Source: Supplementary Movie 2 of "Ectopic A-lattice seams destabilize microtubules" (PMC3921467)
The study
The authors use purified proteins, not cells, to test whether the arrangement of tubulin in the microtubule wall affects microtubule behaviour. Ordinary microtubules have a B-lattice with one A-lattice seam. Assembling tubulin with the fission yeast protein Mal3 gives microtubules with extra A-lattice content.

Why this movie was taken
Both kinds, made from pig brain tubulin with the slowly hydrolysable GTP analogue GMPCPP, were mixed in one flow cell so that they shared the same conditions, including any leftover Mal3. B-lattice microtubules carry Alexa-680 and Alexa-488 (shown red, may look orange where the colours overlap); A-lattice-enriched ones, made with full-length Mal3, carry Alexa-488 only (green). They were bound to a rat kinesin-1-coated surface, Mal3 and unbound microtubules were washed out, and buffer with ATP was added so the kinesin could work. Epifluorescence time-lapse, one field with black side borders. The clock (minutes:seconds.milliseconds) runs from 00:00.000 to 11:23.877, about 2.5 s per frame on average. Scale bar 15 µm.

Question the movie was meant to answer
How do the position and length of each kind of microtubule change over time with ATP, and do the two kinds differ?

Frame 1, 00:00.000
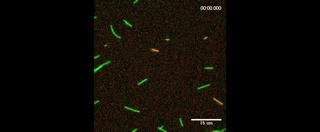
This is a motility system reduced to its parts: stabilised microtubules lying on a lawn of surface-bound kinesin-1. Each kinesin normally steps 8 nm toward the microtubule's plus end along a protofilament, using one ATP per step. With the motors fixed to the glass, the microtubule should instead glide with its minus end leading. Neighbouring protofilaments in a B-lattice pair α- with α-tubulin and β- with β-tubulin; A-lattice contacts pair α with β. Kinesin's footprint lies mainly along one protofilament, so both kinds might be expected to glide; the test is whether altered lateral contacts change gliding or the wall's resistance to motor forces. GMPCPP hydrolyses slowly and unbound microtubules have been washed out, so little spontaneous shortening is expected, and growth is unlikely without added tubulin.

At this starting point both kinds are intact and held near the surface. Three clear B-lattice microtubules carry both dyes and measure about 2 to 6 µm; the more numerous A-lattice-enriched ones, with Alexa-488 only, range from about 1 to over 8 µm. One of these is smoothly bent, probably pinned along its length by several motors. Filaments point in many directions, and a single frame cannot reveal polarity, gliding or length change, so this serves as the baseline.

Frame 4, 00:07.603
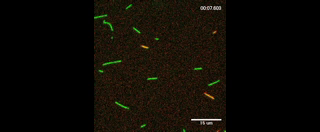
The fixed kinesins are now driving both kinds of microtubule along their own long axes, so ATP is powering the motors and the extra A-lattice contacts do not block gliding. Two B-lattice microtubules and several A-lattice-enriched ones each travelled about 5 to 5.5 µm in 7.6 s, or roughly 0.7 µm/s, similar to kinesin-1 in other gliding assays. Neighbours move in opposite directions, which rules out flow. Given kinesin-1's known direction, each leading tip should be a minus end.

The strongly curved A-lattice-enriched microtubule bends further as its front turns. Another turns at its front and its rear follows the same path, as expected when a free tip wobbles before the next motor catches it.

Several A-lattice-enriched microtubules look about 0.3 to 0.7 µm shorter, while the B-lattice ones keep their length. That difference is close to the resolution limit, so it only hints at subunit loss from the A-lattice-enriched wall.

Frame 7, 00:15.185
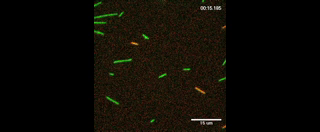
Kinesin-1 keeps sliding both lattice types at the same pace: two B-lattice microtubules and the longer A-lattice-enriched ones each advance another 5 to 5.5 µm (about 0.7 µm/s). Extra A-lattice content still has no clear effect on speed.

The wall's stability now looks less equal. Several A-lattice-enriched microtubules fully in view lose about 0.3 to 0.5 µm more, and two lose 0.8 to 0.9 µm (one from about 5.0 to 4.1 µm, shrinking in every frame), while the two B-lattice ones stay near 4 and 5.7 µm. Losses this large and this repeated are above measurement error, so subunit loss from the A-lattice-enriched wall is now likely. A faint Alexa-488 speck moves at gliding speed, dims and vanishes, perhaps a remnant disassembling, though detachment would look similar. The long filament lengthening at the edge is simply entering view.

The curved microtubule straightens as its rear passes the turn, so its bend mostly records its path, correcting the earlier idea of static pinning; its hooked front may have been a separate short filament. A short A-lattice-enriched microtubule also meets a longer one head-on; their overlap does not show joining.

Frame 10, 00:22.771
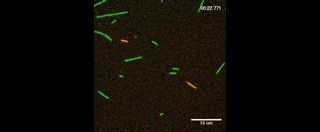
The A-lattice-enriched microtubules are probably losing tubulin mainly from their trailing ends. Over 7.6 s several of them shorten by another 0.3 to 0.8 µm (one from about 7.3 to 6.5 µm), in steps that mostly go the same way, with no fragments breaking off. Their front tips advance about 5 µm, matching the B-lattice ones, while their rear tips advance about 5.4 to 5.8 µm. Kinesin-1 is therefore still pulling at normal speed, and the extra rear travel is retraction of what should be the plus end. The longer B-lattice microtubule stays near 5.8 µm, and the shorter one changes too little to call.

Extra A-lattice contacts may weaken the end's hold on its subunits. Motor force could contribute, but the frames cannot separate it from spontaneous loss.

The head-on pair separates and glides apart, so they had only crossed. The smaller one is now a speck of about 1 µm, still moving, so kinesin can still hold and transport remnants this short.

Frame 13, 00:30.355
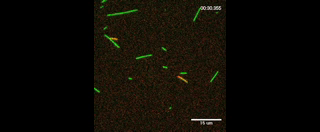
Short A-lattice-enriched microtubules are now disappearing altogether, the expected end of subunit loss that continues while kinesin carries them. The roughly 1 µm remnant from the earlier crossing dims stepwise as it moves and is gone by the end. A second speck fades almost to background, and another short filament shrinks from about 3.5 to 2.6 µm. Gradual dimming favours disassembly over sudden detachment, although partial lift-off remains possible.

Larger A-lattice-enriched microtubules erode too: one goes from about 9.0 to 8.3 µm, with its front advancing about 5.1 µm and its rear 5.8 µm, again pointing to loss at the presumed plus end. Losses vary, however, and the longest barely changes in the few seconds that both its ends are in view. The two B-lattice microtubules glide at similar speed without visible loss.

Losses of 0.5 to 0.9 µm in 7.6 s are unusual for this nucleotide: in another kinesin-1 gliding assay, GMPCPP microtubules did not change in total amount over 15 minutes (PMC7611741). Either the altered wall falls apart by itself or kinesin helps remove its tubulin; speed of loss cannot separate these, and there is no ATP-free comparison here.

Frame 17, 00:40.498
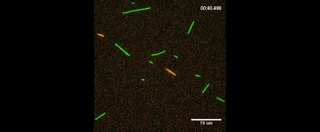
Loss of tubulin from the trailing ends now reaches even the longest A-lattice-enriched microtubule, which goes from about 15.3 to 14.2 µm in 10 s; my earlier remark that it barely changes no longer holds. Its front advances about 6.6 µm and its rear about 7.7 µm, and two other A-lattice-enriched microtubules losing 0.6 to 0.9 µm show the same excess rear travel.

Microtubules that differ several-fold in length shed broadly similar amounts (about 0.3 to 1.1 µm), with no visible breaks. That fits erosion at an end, probably the plus end, better than breakdown all along the wall. Such loss finishes short filaments first, and two moving specks dim and vanish, though detachment remains possible for such faint remnants.

The longer B-lattice microtubule stays near 6 µm and glides at about 0.7 µm/s, so the same kinesin lawn does not visibly erode it. The shorter one crosses an A-lattice-enriched microtubule and glides on with little change, so the crossing neither stops nor cuts either filament.

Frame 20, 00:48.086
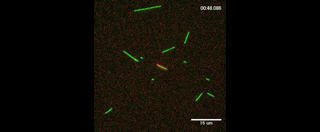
Tubulin loss from the A-lattice-enriched microtubules continues but varies widely, weakening my earlier view of similar amounts from each. Two show the usual trailing-end retraction: the longest goes from about 14.3 to 13.7 µm and another from 6.7 to 6.2 µm, their fronts advancing about 5.2 µm and rears 5.8 µm. One a little over 9 µm long loses only about 0.3 µm, while another falls from about 6.1 to 4.5 µm. That one's rear advances about 5.8 µm, the same excess as the retracting rears of its neighbours, but its front only about 4.2 µm, so it is probably losing tubulin at both ends, including the leading, presumed minus end. Slower gliding with extra rear loss would look the same, and its rear had only just cleared the edge at the start.

Such variation could reflect different amounts or positions of A-lattice contacts, or different motor engagement; neither is visible here. Several short filaments shrink and dim but keep moving.

The longer B-lattice microtubule stays near 5.5 to 6 µm and glides about 5 µm. The shorter one has left the field, leaving a single B-lattice control.

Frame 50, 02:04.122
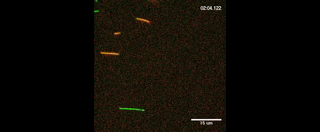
Tubulin loss from the A-lattice-enriched microtubules now runs nearly to completion while kinesin-1 keeps carrying them. The one a little over 9 µm long meets the B-lattice microtubule head-on at about 00:55; the two slide past each other and its front then curls round through a tight turn. It is still near 8.7 µm at 01:15, then loses about 0.11 µm/s and is near 5.1 µm by 01:51, its front advancing about 24 µm and its rear 27.6 µm, so its earlier resistance was only a delay. Another drops from about 6.3 to 3.1 µm by 01:39. Two starting near 4.5 and 3.9 µm shrink steadily to specks and vanish well inside the field, supporting disassembly over sudden detachment. One loses only about 1 µm in 35 s (about 7.6 to 6.5 µm), so stability still varies, perhaps with lattice composition or motor engagement.

The B-lattice microtubule holds near 5.4 to 5.5 µm throughout before leaving.

The final population, three B-lattice microtubules and a 12 µm A-lattice-enriched one, is neither regrowth nor arrival by gliding: it appears within 5 s, after one smeared, out-of-focus frame at 02:01. The view therefore moved to a fresh area, so these are new individuals with unknown starting lengths.

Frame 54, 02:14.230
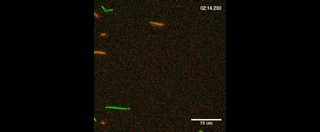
The fresh population behaves like the first: the kinesin lawn moves both lattice types at about 0.65 µm/s, so ATP still drives gliding roughly two minutes in. Tubulin loss is again uneven. The long A-lattice-enriched microtubule goes from about 12.7 to 12.2 µm, its front advancing about 6.8 µm and its rear about 7.2 µm; this fits slow retraction of the presumed plus end but is close to the resolution limit. A shorter A-lattice-enriched one stays near 3.3 µm once fully in view. Two B-lattice microtubules hold near 7.4 and 3.2 µm, so shared motor forces still do not visibly shorten them; their apparent single-dye ends fit the two dyes being imaged moments apart, not selective subunit loss.

The A-lattice-enriched V is not one buckled filament: two microtubules entered separately, and the diagonal one's front has just reached the other's rear. Contact alone does not show end-to-end joining.

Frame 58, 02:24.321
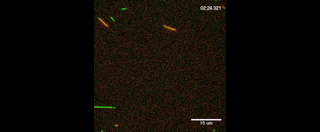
Kinesin-1 keeps gliding both lattice types at about 0.67 µm/s, while tubulin loss remains confined to some A-lattice-enriched microtubules. The V was only a contact: its two members pull apart at once and glide away separately, so no end-to-end joining occurred. One shortens from about 3.7 to 2.8 µm, with its front advancing about 6.9 µm and its rear 7.7 µm, again as expected for retraction of the presumed plus end. The other stays near 3.2 µm on the same lawn. Differences between individual walls or in motor engagement probably explain this, since the two are similar in length and label.

The long A-lattice-enriched microtubule falls to about 11.7 µm before its front leaves the field, supporting the slow loss that was uncertain before.

The B-lattice microtubule followed longest stays near 7.2 to 7.4 µm while steering along a gentle curve. A very short B-lattice one also persists at roughly 2 µm, suggesting that small size alone does not trigger disassembly. Two other B-lattice microtubules disappear by gliding out of view.

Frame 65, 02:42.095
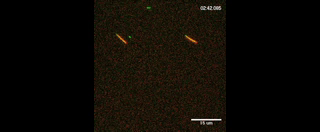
The apparently stable member of the former V is now losing tubulin fastest, so its steady 3.2 µm length was a delay rather than lasting resistance. It shrinks over several steps to about 1.4 µm in 17.8 s. Its front advances about 11.3 µm and its rear about 13 µm, so most of the loss is again at the trailing, presumed plus end; the slightly short front travel could mean some leading-end loss too. Its former partner goes more slowly, from about 2.8 to 2.2 µm, and dims.

A B-lattice microtubule glides alongside the shrinking one, only a few micrometres away, and keeps its length near 7 µm. Another also stays near 7 µm, and both advance about 12 µm (0.67 µm/s). Such close neighbours share buffer and a similar motor lawn, so the difference probably lies in the wall, although the kinesin engaging each filament is unseen.

The long A-lattice-enriched microtubule and the very short B-lattice one leave by gliding, so their exits do not count as disassembly.

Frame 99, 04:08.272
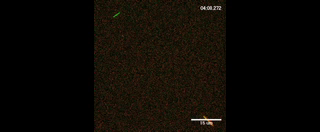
Kinesin-1 keeps carrying one B-lattice microtubule across nearly the whole field without visibly eroding it, while the two A-lattice-enriched members of the former V disappear. The B-lattice one glides about 59 µm in 86 s (0.69 µm/s) and stays near 6.7 to 6.9 µm, so prolonged motor work alone does not visibly strip tubulin from this wall.

Its A-lattice-enriched neighbour vanishes within 15 s, too far inside the field to have glided out, so it probably finished disassembling. Its former partner shrinks to a speck of roughly 1 µm by 02:57, still moving at about 0.7 µm/s. It then dims over several frames and is gone by about 03:10. Its path runs parallel to the nearest edge, about 3 µm inside it, so it faded within view rather than gliding out; this too is most likely complete disassembly. The other long B-lattice microtubule leaves by gliding.

A blurred patch carrying both dyes drifts through, probably unbound material above the surface. A new A-lattice-enriched microtubule glides in at 0.7 µm/s, measuring about 4 µm; any loss is within measurement error.

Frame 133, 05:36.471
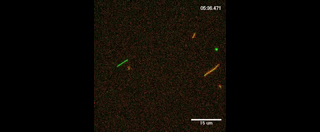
Kinesin-1 keeps gliding both lattice types at about 0.66 µm/s, but again only the A-lattice-enriched wall visibly loses tubulin. By 04:38 the view has probably moved to a fresh area, since filaments appear too far inside to have glided there; the earlier pair were leaving at the edges, not disassembling.

The new long A-lattice-enriched microtubule shortens from about 9.2 to 6.3 µm in 58 s, faster in the second half. Its front advances about 38 µm and its rear about 41 µm, so the retreating trailing end, presumably the plus end, accounts for essentially all the loss. A B-lattice microtubule of similar starting length covers about 38 µm and stays near 9 µm.

Two short B-lattice microtubules, about 1.5 and 2.7 µm, also persist while gliding, supporting the view that short length alone does not cause disassembly. A bright Alexa-488 spot neither moves nor fades, so it is probably a stuck aggregate rather than a transported remnant.

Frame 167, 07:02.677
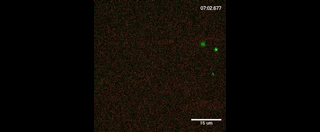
The A-lattice-enriched microtubule keeps losing tubulin from its trailing, presumed plus end. It shortens from about 6.3 to 5.1 µm in the first 18 s, its rear advancing further than its front, and then glides out; only its rear is left at the edge by 06:01. A faint Alexa-488-only speck, probably the remnant of another A-lattice-enriched microtubule, enters at 05:41. It moves at close to gliding speed, turns, and fades out by about 06:04, several micrometres inside the field, so disassembly is the likeliest end for it.

The 2.7 µm B-lattice microtubule glides about 47 µm in 71 s (0.67 µm/s) without measurable shortening, strengthening the case that small size and motor work do not readily erode this wall. The long and very short B-lattice ones also leave by gliding, so the emptying field is mostly departure.

Another short B-lattice microtubule stops by 05:51 and stays put, probably held by an inactive motor or surface defect. At the end it shows only Alexa-488, because the Alexa-680 image is streaked, as if the stage moved during that exposure; its lattice has not changed. A blurred Alexa-488 patch moves more slowly than gliding filaments, so it is probably loose material above the motors.

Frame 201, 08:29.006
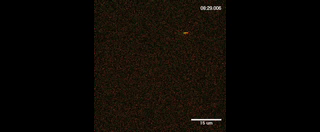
Kinesin-1 now has only B-lattice microtubules to carry. The three stationary or drifting Alexa-488 objects vanish together, and by 07:08 blurred filaments appear too far inside the field to have glided there, so the view has moved again and is still being refocused. No A-lattice-enriched microtubule is visible in this area. They outnumbered the B-lattice ones at the start, so this absence fits progressive disassembly across the surface, though one sparse, chosen field cannot prove it.

The motors remain fully active: all three glide at about 0.66 µm/s, in different directions. The smallest, near 2.5 to 3 µm, covers about 38 µm in 58 s with no clear shortening. The longest looks nearly 10 µm long while blurred, but once sharp it stays near 9.0 to 9.2 µm for more than 40 s, and the middle one stays near 5 µm. Their fronts and rears advance almost equally, so neither wall shows measurable loss of tubulin at either end. Both then leave at the edge, intact.

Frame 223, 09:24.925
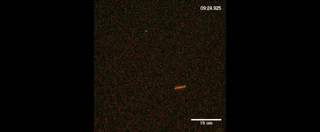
Kinesin-1 is still gliding B-lattice microtubules more than nine minutes in, with no clear loss of tubulin. The short one advances steadily for about 18 µm in 28 s (0.65 µm/s), staying near 2.5 to 3 µm until it reaches the edge; it exits rather than dissolves.

Between 09:02 and 09:05 the view moves to a fresh area, because blurred filaments appear well inside the field; their sharpening reflects refocusing, not assembly. Three B-lattice microtubules are present there. Two leave at the nearest edge. The third glides about 6.6 µm in the last 10 s and stays near 5.7 µm, so ATP and working motors are still available.

In this second sparse area, no gliding A-lattice-enriched microtubule can be identified, which adds to the evidence that this population has largely disassembled. One Alexa-488-only speck, about 1 µm or less, stays in place while the microtubule glides. It may be an aggregate or a stuck A-lattice-enriched remnant; 18 s without clear fading cannot distinguish them. A second Alexa-488 speck is visible only now and then as it drifts toward the edge, more slowly than gliding, so it is probably loose material above the motors.

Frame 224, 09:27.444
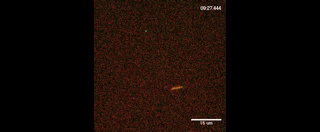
Kinesin-1 carries the remaining B-lattice microtubule forward another 1.7 µm in 2.5 s (about 0.67 µm/s), the same pace as in the first minute, so ATP and active motors are still not limiting after more than nine minutes. Its front and rear advance equally along its own axis and its length stays near 5.8 µm, so neither end shows a net loss of tubulin. This interval is a weak test, though: at the rates seen earlier, even an A-lattice-enriched wall would have lost only about 0.1 to 0.3 µm, which is below what can be resolved here.

The Alexa-488-only speck neither moves nor clearly fades while the microtubule glides on the same surface. It is therefore not being transported by working motors, but it could still be either an aggregate or a stuck A-lattice-enriched remnant. The stronger Alexa-680 background spans the whole field while the filament's own signal above it is unchanged, so it is probably stray light rather than released tubulin.

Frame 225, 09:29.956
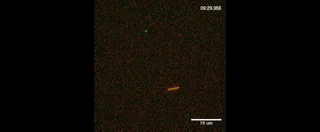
Kinesin-1 goes on gliding the one B-lattice microtubule at an unchanged pace: it advances about 1.7 µm along its own axis in 2.5 s (0.67 µm/s), equivalent to roughly 210 of the motor's 8 nm steps. Its front and rear move equally and its length stays near 5.8 µm, so neither end shows measurable tubulin loss. Over so short an interval, this adds little beyond continuity with the steady length seen since this area came into view. The small differences in the two dyes along the filament are no larger than frame-to-frame noise and do not indicate a change in its wall.

The Alexa-488-only speck still neither moves nor clearly fades, leaving its identity unresolved. The Alexa-680 background has fallen back across the whole field within one frame, which supports a single frame of stray light, since released tubulin would not clear that fast or that evenly.

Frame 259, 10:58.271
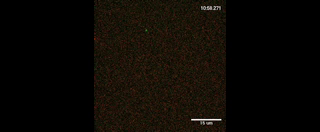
Kinesin-1 carries the last B-lattice microtubules out of the field rather than dismantling them. The one followed since this area came into view glides about 28 µm in 43 s (0.66 µm/s), with its length staying between 5.6 and 6 µm, before its front meets the edge. This is a much stronger test than the preceding short intervals, because many A-lattice-enriched walls lost micrometres over such a time. A second B-lattice microtubule, about 4 µm long, enters and glides through at a similar pace. It measures nearer 3.3 µm by 10:40, so slight loss is possible but within error, and an Alexa-680 trace at the edge at the end fits its departure.

No A-lattice-enriched microtubule glides in during these 88 s. The Alexa-488-only speck neither moves nor clearly dissolves, whereas earlier gliding remnants of this size usually vanished within tens of seconds. It is therefore more likely an aggregate, although a stuck remnant spared by inactive motors could also persist.

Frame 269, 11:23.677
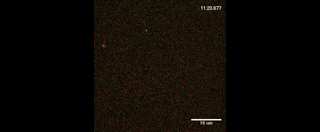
Kinesin-1 brings one more B-lattice microtubule into this nearly empty area, so ATP and working motors remain available beyond eleven minutes. The previous filament is gone from the edge by 11:03, completing its exit. The newcomer carries both dyes, is only about 1 to 1.5 µm long, and enters by 11:16. It covers about 4.8 µm in 7.6 s (0.63 µm/s), close to the earlier pace. Its Alexa-680 signal sits slightly ahead of its Alexa-488, as expected if the dyes are imaged moments apart while it moves.

This microtubule may have started short or eroded slowly out of view; its history is unknown, and any change here is below resolution. Its presence shows that a B-lattice wall this small can still be intact and transported this late, whereas A-lattice-enriched filaments of similar size disappeared in the first minutes.

Still no A-lattice-enriched microtubule glides in. The Alexa-488-only speck has now stayed in place for over two minutes without clear fading, which further favours an aggregate.

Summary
Surface-bound kinesin-1 uses ATP to walk toward microtubule plus ends, so microtubules should glide minus end first. From 00:07 both lattice kinds glided at about 0.65 to 0.7 µm/s, and B-lattice ones still moved at nearly that pace after 11 minutes, so the motors stayed active. The walls fared differently. A-lattice-enriched microtubules lost tubulin from the first minute, mostly at the trailing, presumed plus end, usually at 0.03 to 0.11 µm/s. Some began late: one near 9 µm held until about 01:15, then fell to about 5 µm by 01:51, and one steady near 3.2 µm shrank to about 1.5 µm by 02:42. Several became moving specks and faded out inside the field. Another shortened from 9.2 to about 5 µm between 04:38 and about 05:54. B-lattice microtubules kept nearly all their length and left by gliding; one travelled about 59 µm in 86 s at about 6.7 to 6.9 µm long. The view changed several times. After 07:08 no gliding A-lattice-enriched microtubule was identifiable.

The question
With ATP, both kinds change position alike, gliding along their own axes at similar speed, but their lengths differ: A-lattice-enriched microtubules shorten and often disappear, whereas B-lattice ones show little or no measurable loss. The movie answers this clearly for the two populations. The best evidence is 00:15 to 02:04, the neighbours sharing one lawn at 02:24 to 02:42, and the long pair at 04:38 to 05:36. Later frames support it less strongly, because fields changed and few filaments remained. The cause is only partly answered: this movie has no ATP-free comparison, lattice content is not measured per filament, and the kinds differ in dye and assembly history. Two companion movies help. With both kinds carrying green dyes and A-lattice enrichment made with Mal3's CH domain alone, the enriched ones still nearly vanish within 3.5 minutes while the B-lattice ones persist, so Alexa-680 is not needed for stability. An A-lattice-enriched seed held by antibody, without kinesin but with free tubulin, shows no clear shortening over 26 minutes.

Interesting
First, loss is mainly at the trailing end. Kinesin leaving the plus end might pull weakly held tubulin away, or that end might simply be less stable. I am fairly sure of the asymmetry, not the cause. In another gliding assay, kinesin-1 destroyed capped GDP microtubules mostly from the plus end and only while they glided, but spared GMPCPP ones over 15 minutes (PMC7611741). Polarity-marked microtubules, without ATP and with a minus-end-directed motor, would separate the explanations.

Second, some A-lattice-enriched microtubules lost little before shrinking rapidly. Stable B-lattice stretches or caps might delay erosion, or motor engagement might vary. The delays are clear in a few filaments; the explanation is a guess. How much A-lattice Mal3 induces is also debated: in yeast microtubules assembled with it, later structures show mainly B-lattice contacts (PMC5727398). Gliding followed by electron microscopy of the same filaments, or varied motor density, could test it.

Third, the longer B-lattice tracks, taken together, may shorten very slowly, at about 0.002 to 0.003 µm/s, more than ten times slower than most A-lattice-enriched ones. Single tracks are near measurement error, so confidence is low. Motors might wear down every wall, with extra A-lattice contacts speeding it, or dimming dye might mimic loss. Longer tracking at higher resolution, with and without ATP and with dyes swapped, would tell.

